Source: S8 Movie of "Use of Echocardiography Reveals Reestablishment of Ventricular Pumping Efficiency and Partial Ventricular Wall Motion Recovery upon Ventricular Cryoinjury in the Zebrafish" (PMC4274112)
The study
The authors use 2D echocardiography (ultrasound) in living, anaesthetised adult zebrafish to measure how the heart ventricle pumps and how its wall moves, before and at several times after a local freezing injury (cryoinjury) of the ventricle.

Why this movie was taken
It is one of a series following the same fish before injury and at 7, 30 and 60 days postinjury (dpi). This one is at 30 dpi (label "CI, 30 dpi"). It is a single greyscale panel, a sagittal section with the head to the right and ventral side up. There is no fluorescent marker; brightness is ultrasound echo. V marks the ventricle; the yellow asterisk, not present in every frame, marks the cryoinjured ventricular apex. The ruler at the right is in mm. The caption gives acquisition at 48 Hz, while the screen prints "Frequency 48 MHz"; the methods say videos were saved at 40 frames per second, so exact timing is unsure. No clock is printed. The strain of this fish is not stated.

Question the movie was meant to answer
How do the ventricle and its wall move during the heartbeat 30 days after cryoinjury?

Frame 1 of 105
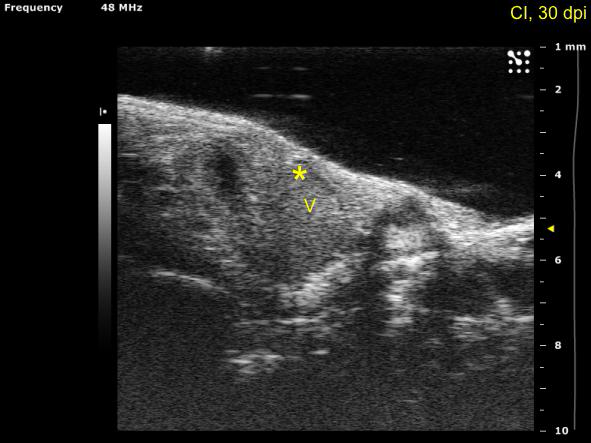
The heart of an adult zebrafish lies just inside the ventral body wall. Its single atrium fills a single ventricle through the atrioventricular valve, and the ventricle ejects into the elastic bulbus arteriosus, toward the head and gills. The ventricle has a thin compact outer wall around a sponge of muscular trabeculae, with blood filling the spaces between them. Its output depends on all of this muscle shortening together.

Freezing killed cardiomyocytes at the apex, marked by the asterisk, 30 days ago. In other cryoinjury studies, fibrin and collagen first replace the dead muscle, then surviving cardiomyocytes divide and the scar slowly shrinks, so at 30 dpi repair is usually incomplete. The movie tests whether the apical wall again moves with the rest of the ventricle or is still stiff and lagging.

In this frame the ventricle gives a fairly even, grainy echo beneath the bright body wall, probably because trabeculae and nucleated red cells both scatter ultrasound, which hides the inner wall border. The apex shows no distinct scar echo, which neither shows nor excludes residual fibrosis. The strongly reflecting tissue headward is probably near the outflow tract. One still cannot give the phase of the beat; wall motion must reveal it.

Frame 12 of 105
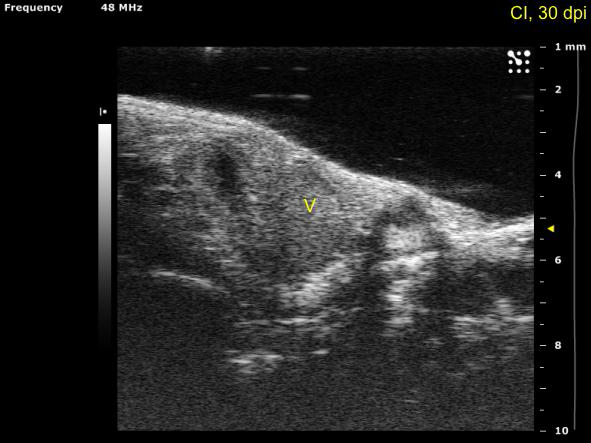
The ventricle shows no contraction or filling here because the opening image is held still: the frames carrying the asterisk are identical, and the grain inside the chamber is fresh only in frame 12. The heart's behaviour during those eleven frames is therefore unknown, and their stillness is no evidence that the apex is stiff.

In this first live view the borders with the body wall and with the strongly reflecting tissue headward and dorsal lie where they were in the held image. With the asterisk gone, the apical tissue lies directly beneath the body wall and scatters ultrasound much like its surroundings, with only a faint, thin darker line between the two. That cannot separate regrown muscle from residual scar. A heart with its apex resting against the body wall is probably relaxed and fairly full, but one image cannot show this.

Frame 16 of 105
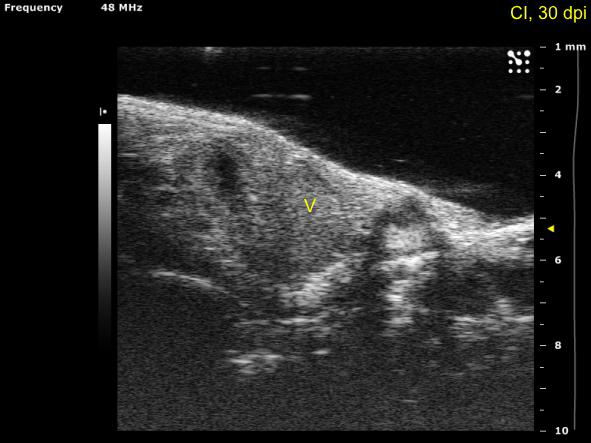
The ventricle is still mechanically quiet. Its ventral border, the apical tissue and the strongly reflecting tissue on its headward and dorsal sides keep their positions, with no sustained inward or outward movement. The fine echo pattern around the V does shift a little while these borders hold. Playback therefore now appears to be live, and small movements of blood or trabeculae may contribute, although ultrasound noise alone could do the same.

Four frames are only about a tenth of a second at the stated rates, short enough to fall within the rest between beats. The cardiomyocytes are probably relaxed, with little net flow into the ventricle before the atrium contracts; in zebrafish, atrial contraction supplies much of ventricular filling. A brief pause near another turning point of the cycle remains possible. Because the uninjured wall is also still, the motionless apex says nothing yet about scar stiffness or recovery.

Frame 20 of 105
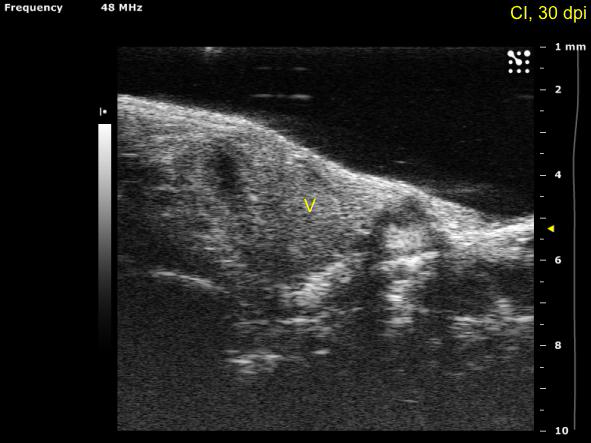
The ventricle stays at rest: its ventral border, the apical region and the strongly reflecting tissue headward and dorsal of it all hold position, with no sustained inward or outward wall movement. The small changes are inside the chamber, where the fine echo pattern shifts slightly between the V and the ventral wall and toward the headward border, while the stronger echoes around it keep their form. That favours slow movement of red cells or slight shifts of trabeculae over ultrasound noise, but only weakly.

The cardiomyocytes are probably still relaxed late in filling, with too little blood entering to stretch the wall visibly. A pause lengthened by anaesthesia, which slows the zebrafish heart, would fit too. Without a visible change in ventricular size, neither atrial contraction nor the start of ejection can be called. The injured apex and the uninjured wall are equally still, so this interval does not test recovery.

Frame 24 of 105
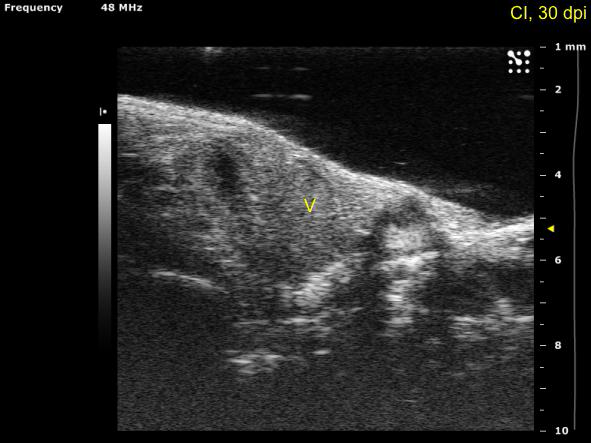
The ventricle is still at rest. Its apical edge, the overlying body wall and the strongly reflecting tissue headward and dorsal of it keep their places to within about 0.02 mm, and only the fine echo grain within the chamber changes. Nor do the deeper echoes dorsal to the ventricle, the side where the atrium normally lies, show any displacement that would signal atrial contraction, although the atrium itself cannot be identified here.

With live playback beginning at frame 12, this quiet phase has lasted roughly 0.25 to 0.3 s at the stated rates. A pause between beats, probably lengthened by anaesthesia, fits better than the brief turning point between contraction and relaxation, unless playback is slowed. The cardiomyocytes would then be relaxed, awaiting the next pacemaker impulse. The cryoinjured apex cannot be judged until the surrounding muscle shortens.

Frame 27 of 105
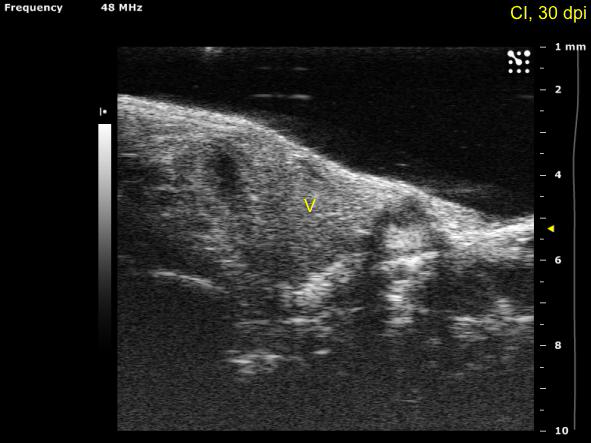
The ventricle is probably beginning to leave its rest. Between the V and the strongly reflecting headward tissue, the fine echo pattern reorganises faster than in the preceding frames and starts to shift dorsally and toward the tail. The apical edge under the body wall has hardly moved, and the headward and dorsal reflectors stay in place, so the change belongs to the chamber and not to drift of the whole fish.

This could be the first shortening of trabecular muscle, or blood set moving as the atrium empties or the ventricle starts to contract; the grain alone cannot tell red cells from muscle. The displacement is still only about 0.01 to 0.02 mm. The cryoinjured apex has not clearly joined in.

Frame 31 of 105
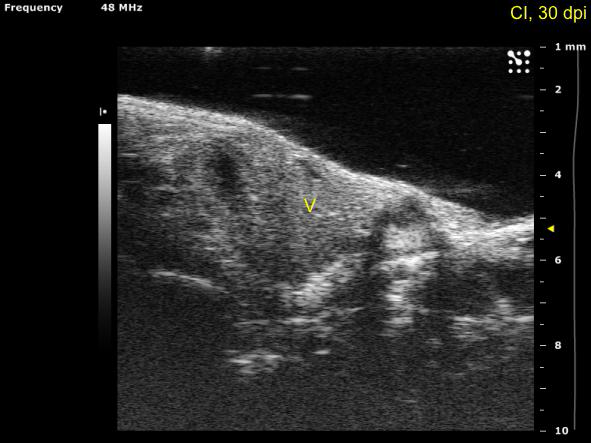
The ventricle is now starting to move inward. Tissue in the headward part of the chamber continues to shift dorsally and tailward, by about 0.03 mm since the quiet phase, while the reflectors headward and dorsal of the chamber stay put. Contraction of uninjured muscle is the simplest cause, although flowing blood could carry part of the grain.

The apical edge is only beginning to leave the body wall, by a few hundredths of a millimetre. Between them a thin, echo-poor cleft becomes more distinct. It probably holds pericardial fluid exposed as the heart withdraws; a blood space just inside the wall is less likely but not excluded. The apex seems to follow the deeper tissue by a few frames, which might be late activation, slack in weak scar tissue or simply the direction of pull. One beat cannot separate these.

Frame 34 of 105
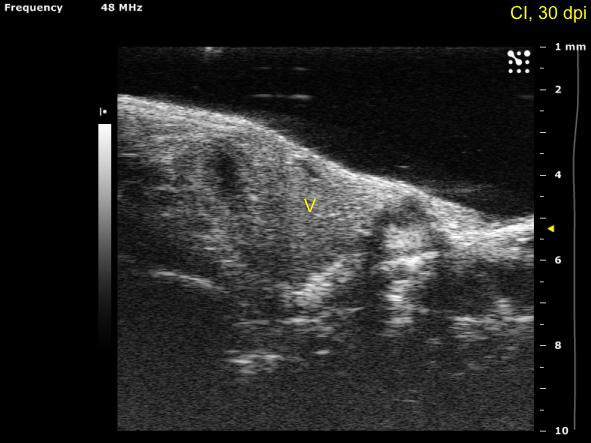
The apical edge is now clearly withdrawing from the body wall, so the inward movement has reached the injured region. The edge moves inward by a further 0.03 to 0.06 mm over these three frames, and the oblique echo-poor cleft between it and the body wall sharpens. The tissue deeper in the chamber keeps shifting dorsally and tailward.

This is most simply early systole, with shortening muscle drawing the ventral wall inward. Scar can be pulled by living neighbours, so movement alone does not show that new apical cardiomyocytes contract. The tailward end of the apical edge has barely moved yet, so the inward motion is not simultaneous along it. The steady headward and dorsal reflectors argue against drift of the fish or the probe.

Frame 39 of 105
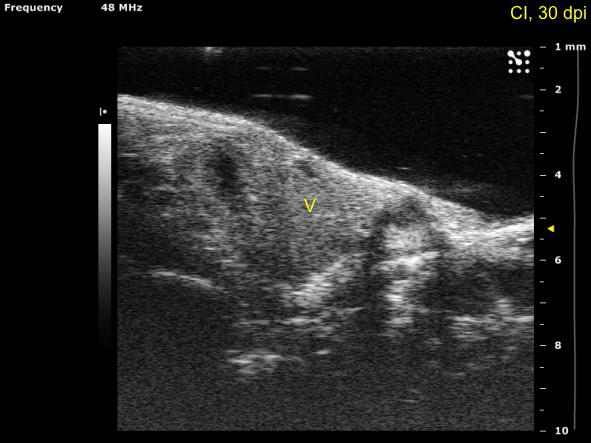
The ventricle is contracting, with the apical edge moving inward at close to its fastest. It travels another 0.05 to 0.06 mm from the body wall over these five frames, and the apical tissue also slides toward the tail. The echo-poor cleft between edge and body wall broadens and darkens steadily, as expected if the ventricle draws away and leaves pericardial fluid behind.

The overlying body wall begins to dip inward by about 0.01 to 0.02 mm, much less than the heart, probably drawn in as the ventricle recedes. The strongly reflecting headward and dorsal tissue stays still. The apex is therefore not immobile at 30 dpi and is moving in the inward direction expected of systole, not bulging outward. Whether its own muscle pulls or neighbouring muscle drags it remains open. The tailward slide suggests that the heart also swings or rotates slightly.

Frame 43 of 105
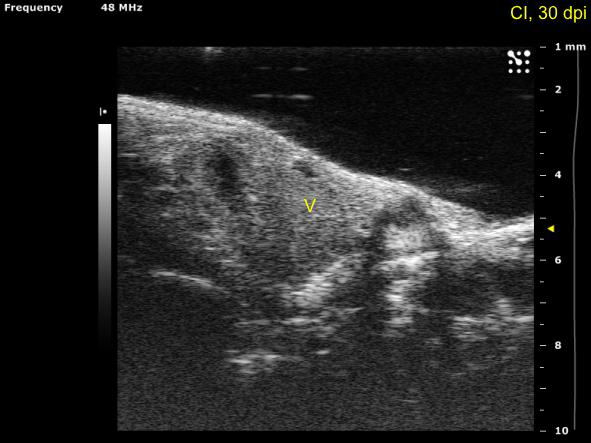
Inward movement of the ventricle continues and passes about half of the way. The apical edge withdraws a further 0.02 to 0.05 mm, now including its more tailward part, which had lagged. The apical tissue keeps sliding tailward, and the echo-poor cleft beneath the body wall darkens and becomes more sharply edged as more fluid or blood space is exposed.

The deeper headward tissue still moves the same way but more slowly than at the start, so it is already well through its excursion while the apex is at mid-course. That pattern fits a short delay at the injured apex, but normal spread of contraction or a swing of the heart could produce it too. The overlying body wall keeps dipping slightly. With the headward and dorsal reflectors still fixed, this is motion of the heart and not of the whole image.

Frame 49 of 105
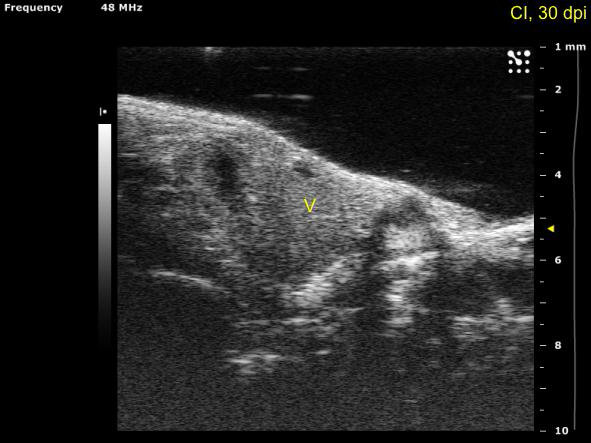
The ventricle is in late contraction. The apical edge moves inward by another 0.04 to 0.1 mm, most at its tailward end, so the part that started last is catching up. The echo-poor cleft it leaves beneath the body wall has drawn together from two joined, oblique parts into a compact, dark oval, because the receding edge has changed the shape of the space.

The deeper headward tissue is close to its furthest position, and the inner echoes change more slowly than before, as expected when muscle approaches its shortest length. The body wall over the apex has dipped by about 0.04 mm, while the strong dorsal and headward echoes stay in place. Ejection is the likely consequence, but neither valve opening nor a swelling bulbus can be seen. At the stated rates this inward phase has already lasted about 0.4 to 0.5 s, slow for an adult zebrafish, so playback is probably slowed.

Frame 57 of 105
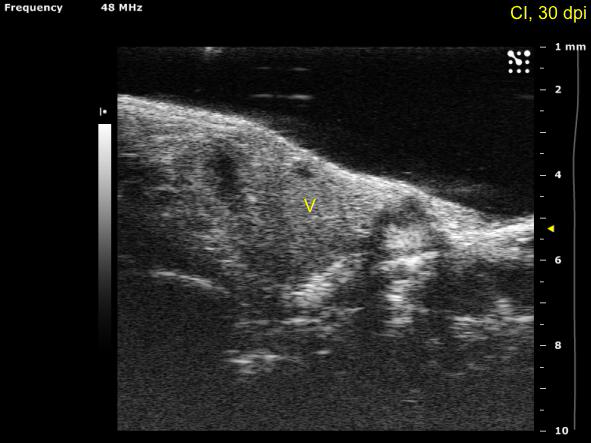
The ventricle reaches nearly full inward displacement and its motion slows. The apical edge advances another 0.05 to 0.1 mm and now lies about 0.25 mm further in than during the quiet phase. The echo-poor cleft between it and the body wall is close to its deepest and darkest, not closing.

Echo grain near the apical wall and in the deeper headward chamber changes very little from frame to frame, which fits muscle near its shortest length at end-systole. The overlying body wall has dipped only about 0.05 mm, and the reflectors headward and dorsal of the heart have not followed, so the apex has moved relative to its surroundings. Most tracked tissue arrives at its limit together despite the apex's later start. The injured region is therefore being moved through the beat, but scar pulled by living muscle would look similar.

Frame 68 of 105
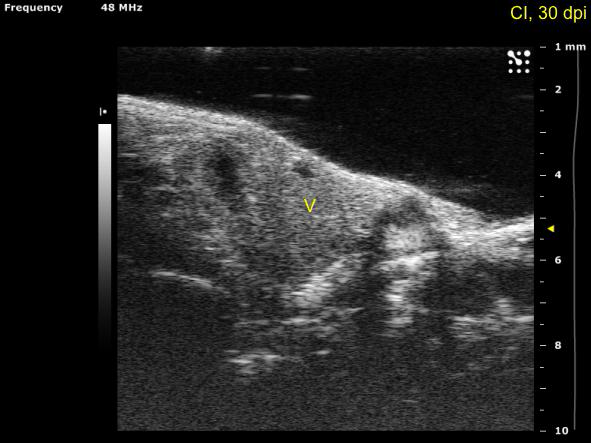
The ventricle passes its turning point within this interval and begins to relax. The apical edge holds its innermost position until about frame 60, then starts back toward the body wall, recovering about 0.02 to 0.03 mm by the end. The overlying body wall also begins to rise. The echo-poor cleft stays dark and broad because the edge has so far returned only slightly.

The deeper headward tissue remains almost stationary, so the apical wall is the first part seen to recoil. Falling tension in the cardiomyocytes, elastic recoil and early refilling could all push the wall outward, and the frames do not separate them. The reversal is smooth, with no outward bulge of the apex while the rest is still moving in, so there is no sign of paradoxical motion. The headward and dorsal reflectors again stay fixed.

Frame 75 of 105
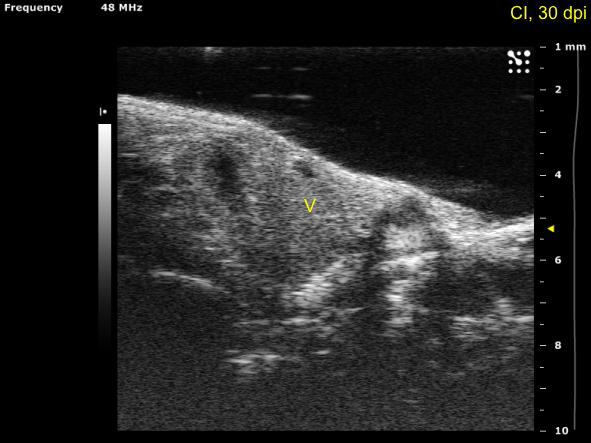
The ventricle is relaxing, and its apical edge travels back toward the body wall by about 0.03 to 0.08 mm. The echo-poor cleft between them narrows into two joined, oblique parts, close to the form it had on the way in, and the body wall rises with it. Most of the apical tissue also slides back headward, reversing its earlier motion.

The deeper headward tissue has hardly changed depth, although it starts to drift headward. The wall near the apex thus moves outward before the deeper chamber tissue follows. Early filling and elastic recoil are both plausible causes; blood entering through the atrioventricular valve cannot be seen. The cleft retraces its path as the tissue beside it moves, which favours a space opened and closed by the heart's motion over echo noise.

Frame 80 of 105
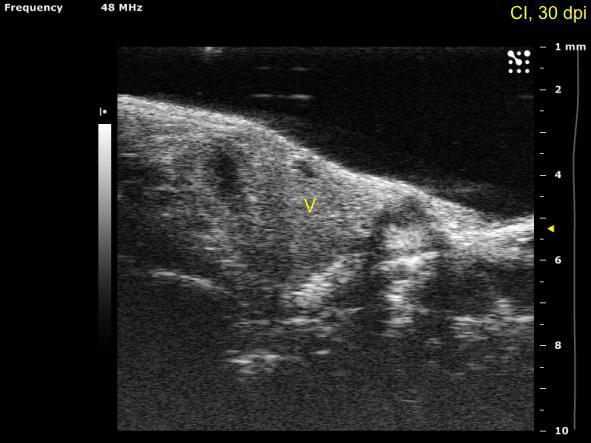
The ventricle continues to relax and its apical edge is now more than halfway back, having moved outward another 0.02 to 0.05 mm. The cleft beneath the body wall keeps two joined, oblique parts but is narrower than at full inward displacement. The body wall has nearly regained its resting position.

The deeper headward tissue now begins to move back as well, later than the apex, while the dorsal reflectors stay within about 0.01 mm of their earlier positions. The wall and the deeper trabecular tissue therefore do not return as one rigid block, which argues against simple drift of the heart through the image. Filling is the likely function of this phase, but chamber area cannot be measured because the dorsal and tailward borders blend with neighbouring tissue.

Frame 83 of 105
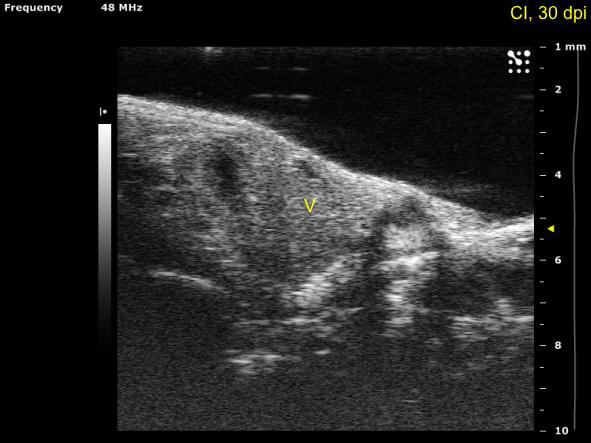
The apical wall keeps moving outward as the ventricle relaxes and probably fills. Its edge recovers about another 0.01 to 0.04 mm in these three frames, and the echo-poor cleft pales and thins to an oblique streak because the heart is closing the space beneath the body wall. The apical tissue slides headward at the same time.

The overlying body wall is back at about its resting level, and the deeper headward tissue is returning more slowly. The strong headward and dorsal echoes do not share the motion. Smooth outward recovery shows that the injured region is not locked in place by scar or adhesion, although it says little about how much of its muscle is alive, since filling pressure can push passive tissue outward too.

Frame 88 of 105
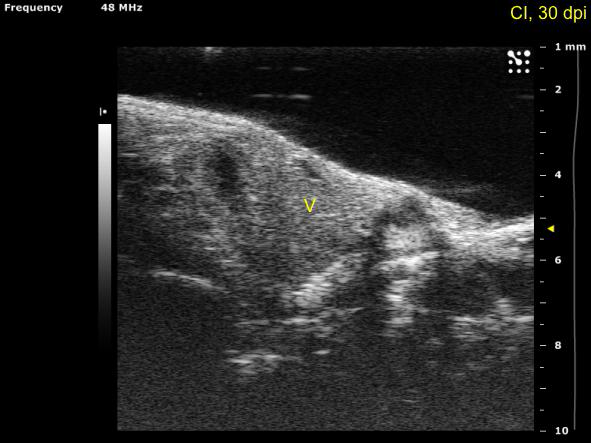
The ventricle is late in its outward movement. Most of the apical edge moves another 0.03 to 0.05 mm toward the body wall, leaving the echo-poor cleft as a narrow oblique streak whose tailward part has largely closed. The remaining dark streak lies nearer the head, so the space closes unevenly along the wall.

The deeper headward tissue is also returning, with about a third of its dorsal excursion recovered, while the apical tissue has regained most of its own. The body wall now stands slightly further out than it did before contraction, perhaps because the filling ventricle presses on it, although slow movement of the fish could add a displacement this small. No atrial contraction or valve motion can be identified.

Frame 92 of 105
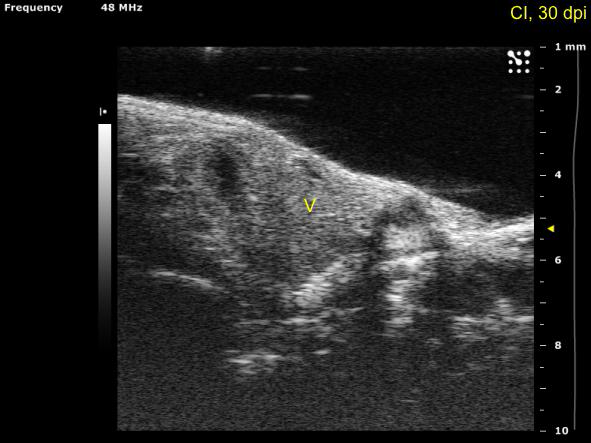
The apical edge has almost returned to the body wall, after moving outward a further 0.02 to 0.07 mm along most of its length. The apical tissue is near the place it held in the quiet phase, and the cleft is now a thin oblique streak. The ventricle is therefore nearing the end of its relaxation and probably of its early filling.

In zebrafish, the elastic bulbus arteriosus swells during ejection and recoils afterwards to keep blood flowing to the gills. The strongly reflecting headward tissue and its echo-poor rim show no such change here. They may lie beside the bulbus instead of being it, so their stillness does not argue against ejection. The deeper headward part of the chamber is still moving back, behind the apex.

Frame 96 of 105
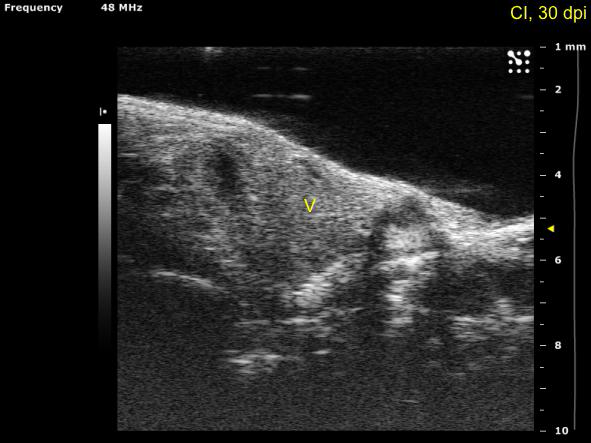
The apical edge is back at its starting place against the body wall, and its outward movement slows. The echo-poor cleft has shrunk to a short dark core nearer the V with a faint streak beside it. This completes one inward-and-outward excursion of the injured apex, with no residual displacement that would suggest stiff tissue held out of position.

The overlying body wall stands about 0.02 mm further out than before contraction, which fits a well-filled ventricle pressing against it, or a small shift of the fish. Deeper in the headward chamber the grain still shifts headward, so blood or trabeculae there have not settled. The strongly reflecting headward tissue and the dorsal echoes keep their positions.

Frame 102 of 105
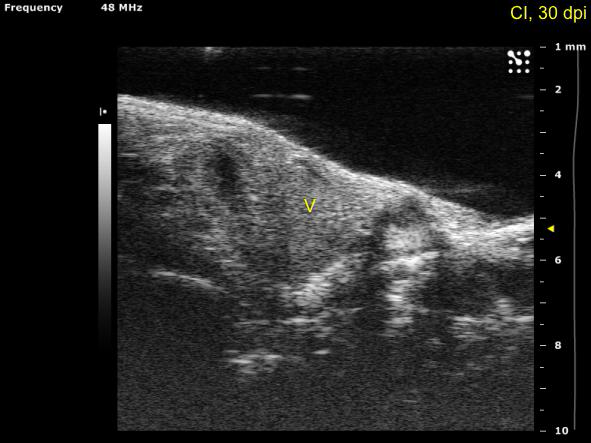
The apical wall is again at rest against the body wall, in nearly the pattern seen during the quiet phase before contraction; the best match with frames 24 to 26 comes at about frames 101 to 103. One cycle therefore takes about 77 frames, or 1.6 to 1.9 s at the stated rates, equal to 31 to 37 beats per minute. Published rates for anaesthetised adult zebrafish were about 63 to 125 beats per minute, depending on tricaine dose [PMC5278526], so slowed playback is likelier than true bradycardia, though neither is excluded.

The cleft is reduced to a faint oblique streak because the heart fills the space. Deep in the headward chamber the grain begins to reorganise quickly again, while the apex stays still. This resembles the start of the earlier contraction and may be late filling or the onset of the next beat.

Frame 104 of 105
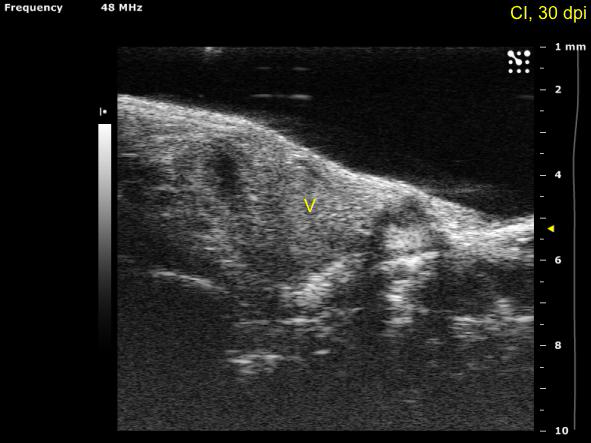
The apical edge stays against the body wall over these last two frames, with the cleft still only a faint streak, so the injured wall is in its resting position. Deeper in the headward chamber the tissue shifts dorsally by about 0.01 mm, and its grain reorganises rapidly. The same region changed first, ahead of the apex, when the earlier contraction began.

This may be the start of a second beat, or blood moving late in filling; the movie stops before the apex can show which. The tissue at the 30 dpi apex has thus completed one full excursion inward and back. The frames do not show whether its own cardiomyocytes provided the pull or whether residual scar was carried by contracting neighbours.

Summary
In zebrafish, the atrium fills a sponge-like ventricle, whose trabeculae and compact wall shorten to eject blood into the elastic bulbus arteriosus. Here the ventricle goes through about one slow beat. The opening image is held still through frame 11. The heart is then quiet until about frame 27, when tissue deep in the headward chamber begins to shift. The injured apical edge follows from about frames 31 to 35, moves inward and tailward, and reaches its limit near frame 60, about 0.25 mm further from the body wall. It then returns, and is back in place by about frame 96.

An echo-poor cleft beneath the body wall opens and closes with this movement. It is probably pericardial fluid exposed as the ventricle withdraws, though a blood space just inside the wall is possible. The body wall over the apex dips by only about 0.05 mm, while the strong headward and dorsal reflectors hardly move. The deep grain changes quickly again at frames 102 to 104, perhaps as the next beat starts.

One cycle lasts about 77 frames, or 1.6 to 1.9 s at the stated rates. An uninjured fish in the same series takes about 114 frames per beat, so slowed playback is likelier than injury-related bradycardia.

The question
The frames answer the question partly. The apical wall at 30 dpi is not motionless: it moves inward and back once, in the direction expected of contraction, without an outward bulge while neighbouring tissue moves in. Calling the inward phase systole is an inference, because no valve motion or ejection is visible. Its start may lag the deeper headward tissue by roughly 4 to 8 frames, but both turn at nearly the same time. Total chamber shortening cannot be measured, since the dorsal and tailward borders are unclear, and part of the motion may be a swing of the heart. The movie cannot show whether apical cardiomyocytes pull or scar is carried by living neighbours. In another cryoinjury study, ejection fraction recovered by 30 dpi while movement of injured wall segments was still reduced, and delay between opposite walls lasted to 60 dpi [PMC4390243].

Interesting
1. The apex appears to start a few frames after the deeper headward tissue, its more tailward edge later still. Residual scar or slow conduction could cause this, but so could normal spread of contraction or moving blood. Confidence is low. Speckle tracking over many beats with simultaneous ECG, compared with the same fish before injury, could test it.

2. The apex returns outward before the deeper headward tissue. Elastic recoil of a repaired wall or early filling might do this. Confidence is low to moderate that the order is real, low for its cause. Inflow Doppler timed against wall motion could separate recoil from filling.

3. The apex moves well, yet has no persistently bright echo distinct from neighbouring tissue. Its scar may be small or mixed with regrown muscle, but collagen need not stand out, and passive scar can be dragged. Confidence is low. Regional strain, followed by collagen and cardiomyocyte staining in the same plane, could distinguish these.

